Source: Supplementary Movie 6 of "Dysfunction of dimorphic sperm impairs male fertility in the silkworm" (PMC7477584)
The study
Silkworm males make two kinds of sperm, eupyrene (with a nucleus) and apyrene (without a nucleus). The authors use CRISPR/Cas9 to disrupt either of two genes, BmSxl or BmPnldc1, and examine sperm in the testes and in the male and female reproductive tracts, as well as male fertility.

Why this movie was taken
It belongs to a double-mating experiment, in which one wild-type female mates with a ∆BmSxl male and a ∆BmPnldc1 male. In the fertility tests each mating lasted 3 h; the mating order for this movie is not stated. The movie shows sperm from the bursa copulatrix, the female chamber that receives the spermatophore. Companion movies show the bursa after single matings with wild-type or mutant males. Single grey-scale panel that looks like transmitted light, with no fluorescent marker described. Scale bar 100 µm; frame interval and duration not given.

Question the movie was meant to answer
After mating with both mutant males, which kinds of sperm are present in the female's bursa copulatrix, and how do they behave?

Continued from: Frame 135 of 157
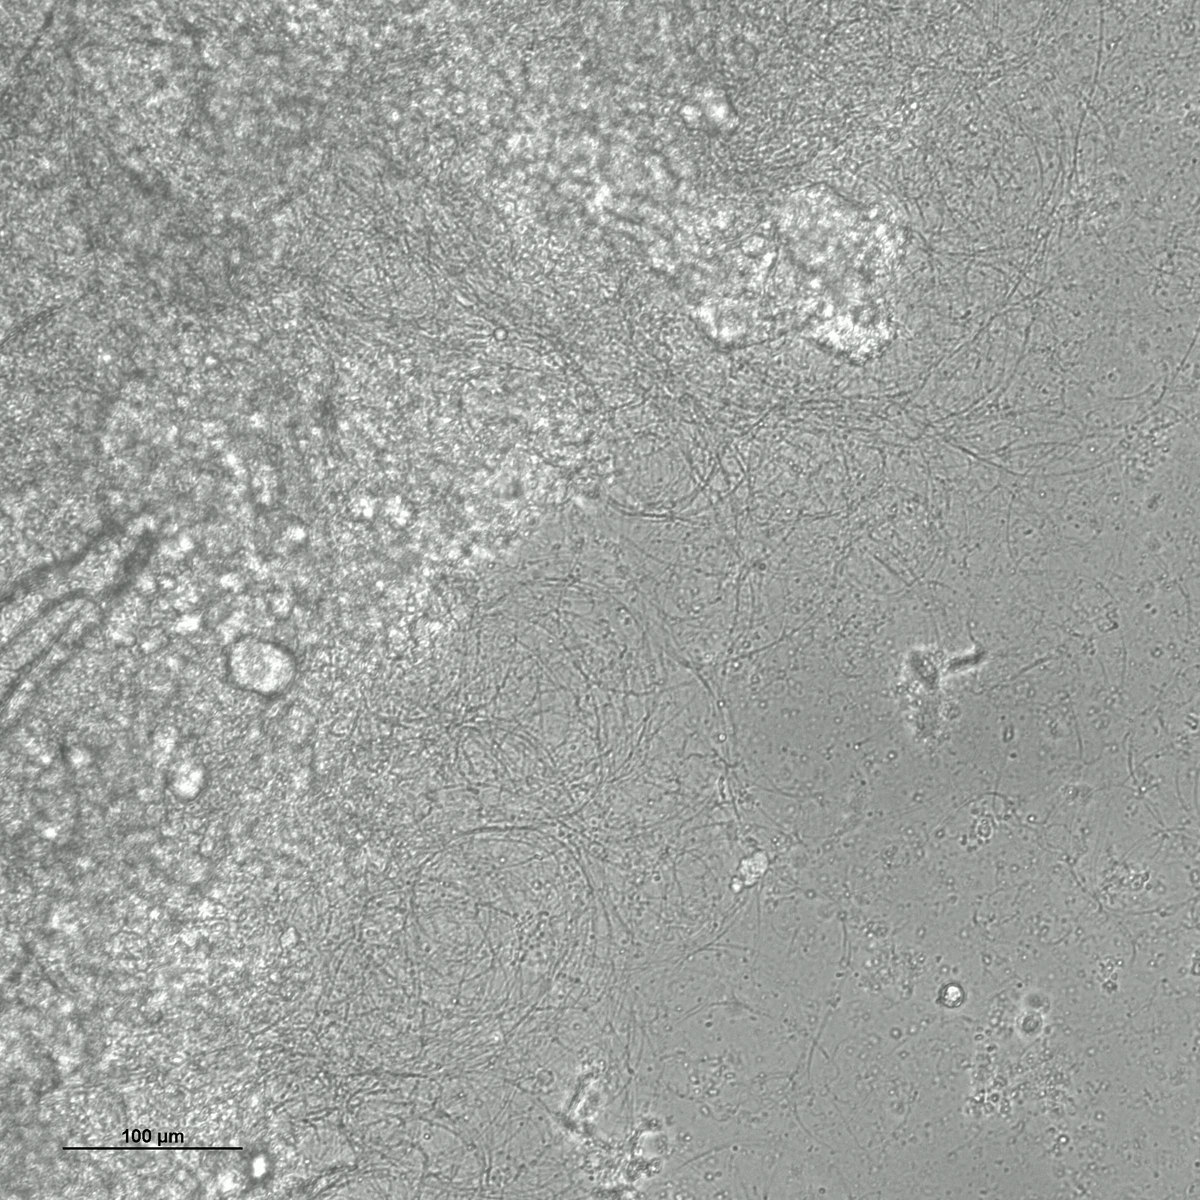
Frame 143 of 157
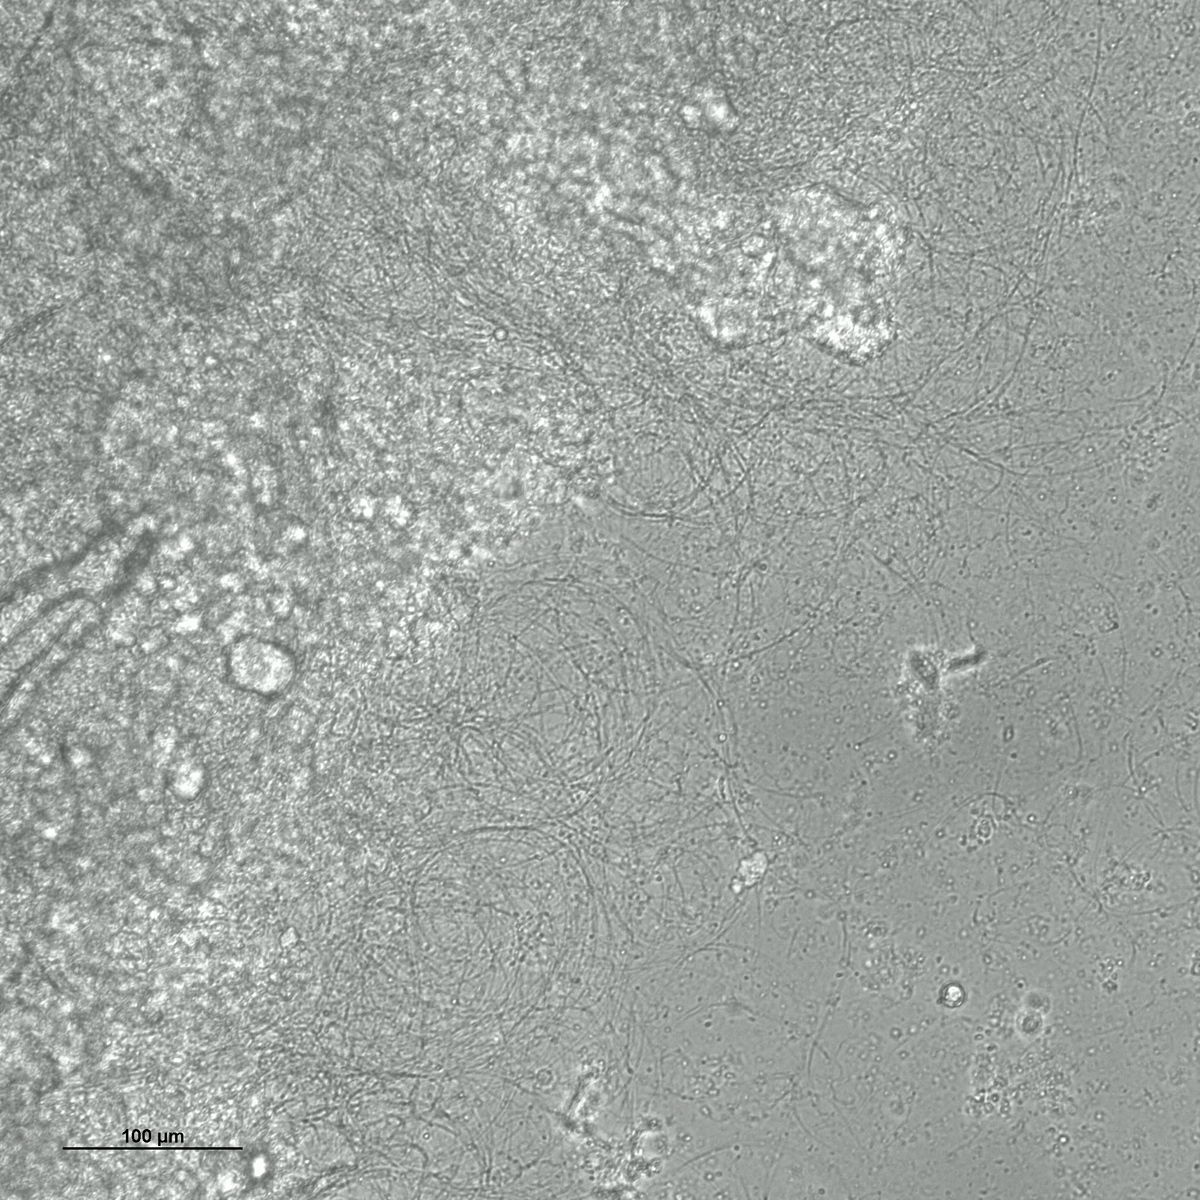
The arrangement changes little. The upper of the two lower whorls shows its rounded arcs along the upper edge slightly better than before, but the change is no larger than its ordinary fluctuation, and the central rings of the lowest whorl finish about as clear as they began. I therefore see no transfer of order from one whorl to the other. Small motile sperm keep the fine texture changing across both.

The star-like site stays at the edge of the upper whorl, so the long sperm meeting there remain held or tangled, or share an exit from the mass. Past the branch point beneath the bright clump, the loop and the band behind it keep their courses. The thicker strand between the whorls is unchanged, with no visible bundle release or net advance.

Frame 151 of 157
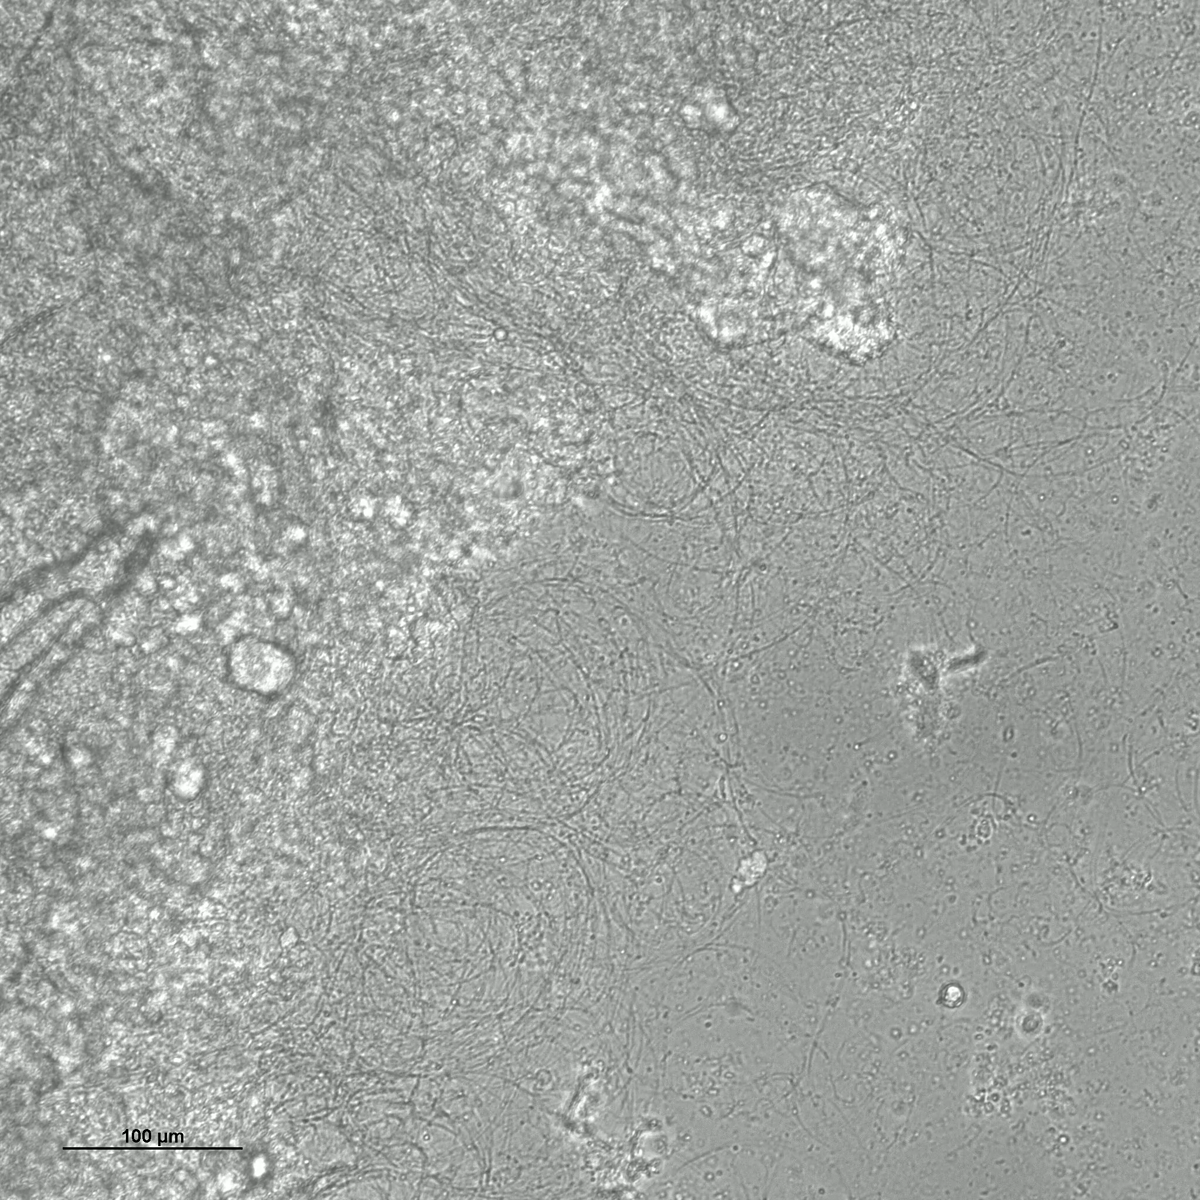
The long sperm hold almost everywhere, with one small exception. The long arc on the fluid side of the upper whorl becomes noticeably fainter by the end, with only a slight sideways shift, so it has probably moved a little in depth or been covered; it has not left. The arcs inside that whorl and the central rings of the lowest look much as they did, and the star-like site stays in place.

Beneath the bright clump, the band, branch point and shallow loop hold, and so does the thicker strand. Late in the movie the small sperm are still moving between the long ones, without dispersal, net advance or visible bundle release. The double-mated bursa therefore still looks like the mixture expected if one male supplied motile apyrene sperm and the other the long eupyrene sperm, although no marker proves the parentage.

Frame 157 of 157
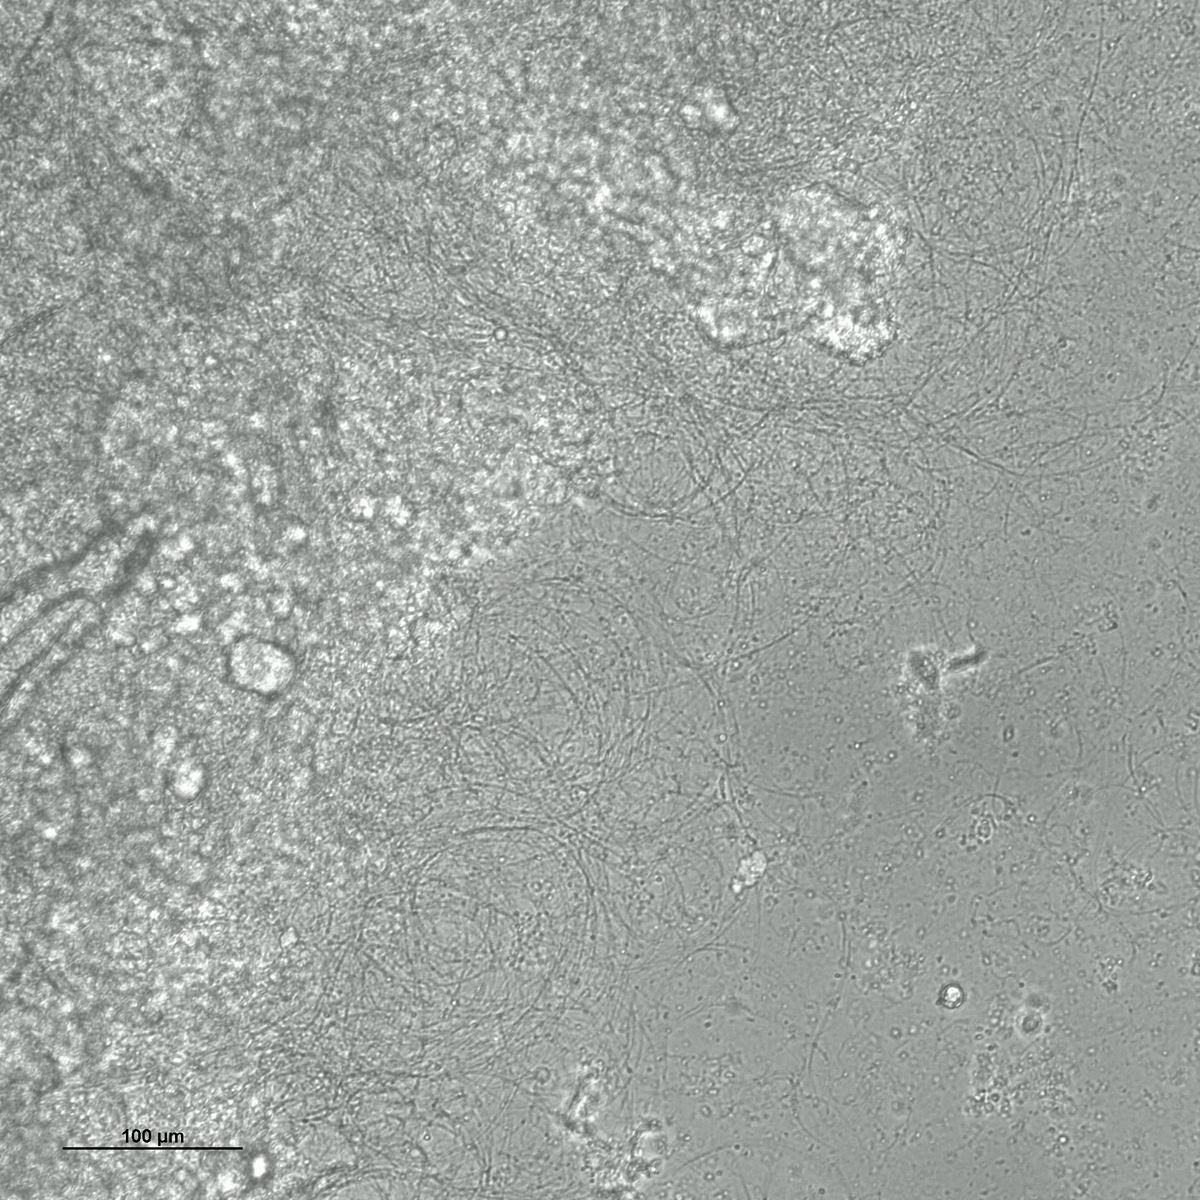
The same division of behaviour lasts to the end. Small sperm still flicker through the whorls, while the lowest whorl keeps its central rings and rim, no clearer than before, and the star-like site above is still recognisable though partly obscured. Beneath the bright clump, the band, branch point and loop hold. The thicker strand is unchanged.

Over the whole movie, the bursa holds many separate or loosely tangled long sperm that barely move and a dense population of finer, motile sperm among them, with no visible bundle release and no net advance. The long, smooth sperm match those left motionless after ∆BmSxl mating, and the fine motile ones match those after ∆BmPnldc1 mating. So the movie supports both kinds being present together, probably eupyrene from the first male and apyrene from the second. Nuclear staining and egg-laying tests are still needed to prove identity and rescue of fertility; in a later study, a similar double mating of ∆BmSxl with another eupyrene-defective mutant did restore fertility (PMC8970482).

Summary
Silkworm males deliver eupyrene and apyrene sperm together in a spermatophore. Apyrene sperm help eupyrene sperm reach the spermatheca (PMC8970482), so males with complementary defects might supply what each other lacks. No frame interval is given and about half the frames repeat the one before, so times are frame numbers only.

From frame 1, abundant long, smooth sperm lie around a granular mass, many in whorls a little over 100 µm across, with finer sperm between them. From the first changed frames onward, the fine sperm move everywhere near the mass, whereas the long sperm form a nearly fixed framework: the thicker strand between the two lower whorls, the band and shallow loop beneath the bright clump, the whorl rims and the star-like site keep their places throughout, most traced strands to within about half a micrometre. Debris and clumps stay fixed, so this is not flow. What varies is local clarity: the lowest whorl's central rings are clear until about frame 35, fade near 37–40, return by 103, dip at 119 and peak at 127; the upper whorl looks most concentric at 89. A short filament beside the debris creeps by roughly 10 µm and turns slightly. No net advance or bundle release is visible.

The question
The movie answers the question in good part when set beside its companions. The bursa after ∆BmSxl mating holds long, smooth sperm that are practically motionless; after ∆BmPnldc1 mating it holds dense, fine, wavy, motile sperm without whorls; after wild-type mating it holds both. This double-mated bursa also shows both: quiet long sperm, probably eupyrene from the ∆BmSxl male, and motile fine sperm, probably apyrene from the ∆BmPnldc1 male. Published work agrees that apyrene sperm are smaller and swim sooner and faster (PMC10926456). I see no clear intact bundle, though the dense mass could hide some.

Identity rests on shape and movement, in one field per mating. No nuclear stain or male-specific marker is shown, and the movie does not report arrival in the spermatheca or fertility. It supports the presence of complementary sperm; it does not demonstrate rescue, which needs the spermatheca movie, staining and egg counts.

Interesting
1. The long sperm stay put while small sperm beat among them for the whole movie. If the small ones are apyrene, their help is not visible here as carrying eupyrene sperm along; it may need stirring over a longer time, the duct, or the female's contractions. Confidence in the two behaviours is high, in the cause low. Sperm labels and longer imaging in the intact tract would test this.

2. The lowest whorl's central rings fade and return at much the same radii (frames 35–103, 115–127) inside an unmoved rim. Motile sperm probably cover or jostle the same long sperm. Confidence is moderate, because small depth changes could contribute. Fast volumetric imaging would separate covering from movement.

3. Long sperm meet at a star-like site at the edge of the granular mass, present from frame 1 to the end. It may be a tangle, sticky secretion or a shared exit from the mass, perhaps where a bundle came apart. I am fairly sure the site is lasting, but not of its cause. Optical sectioning, with nuclear and secretion staining, would help tell.

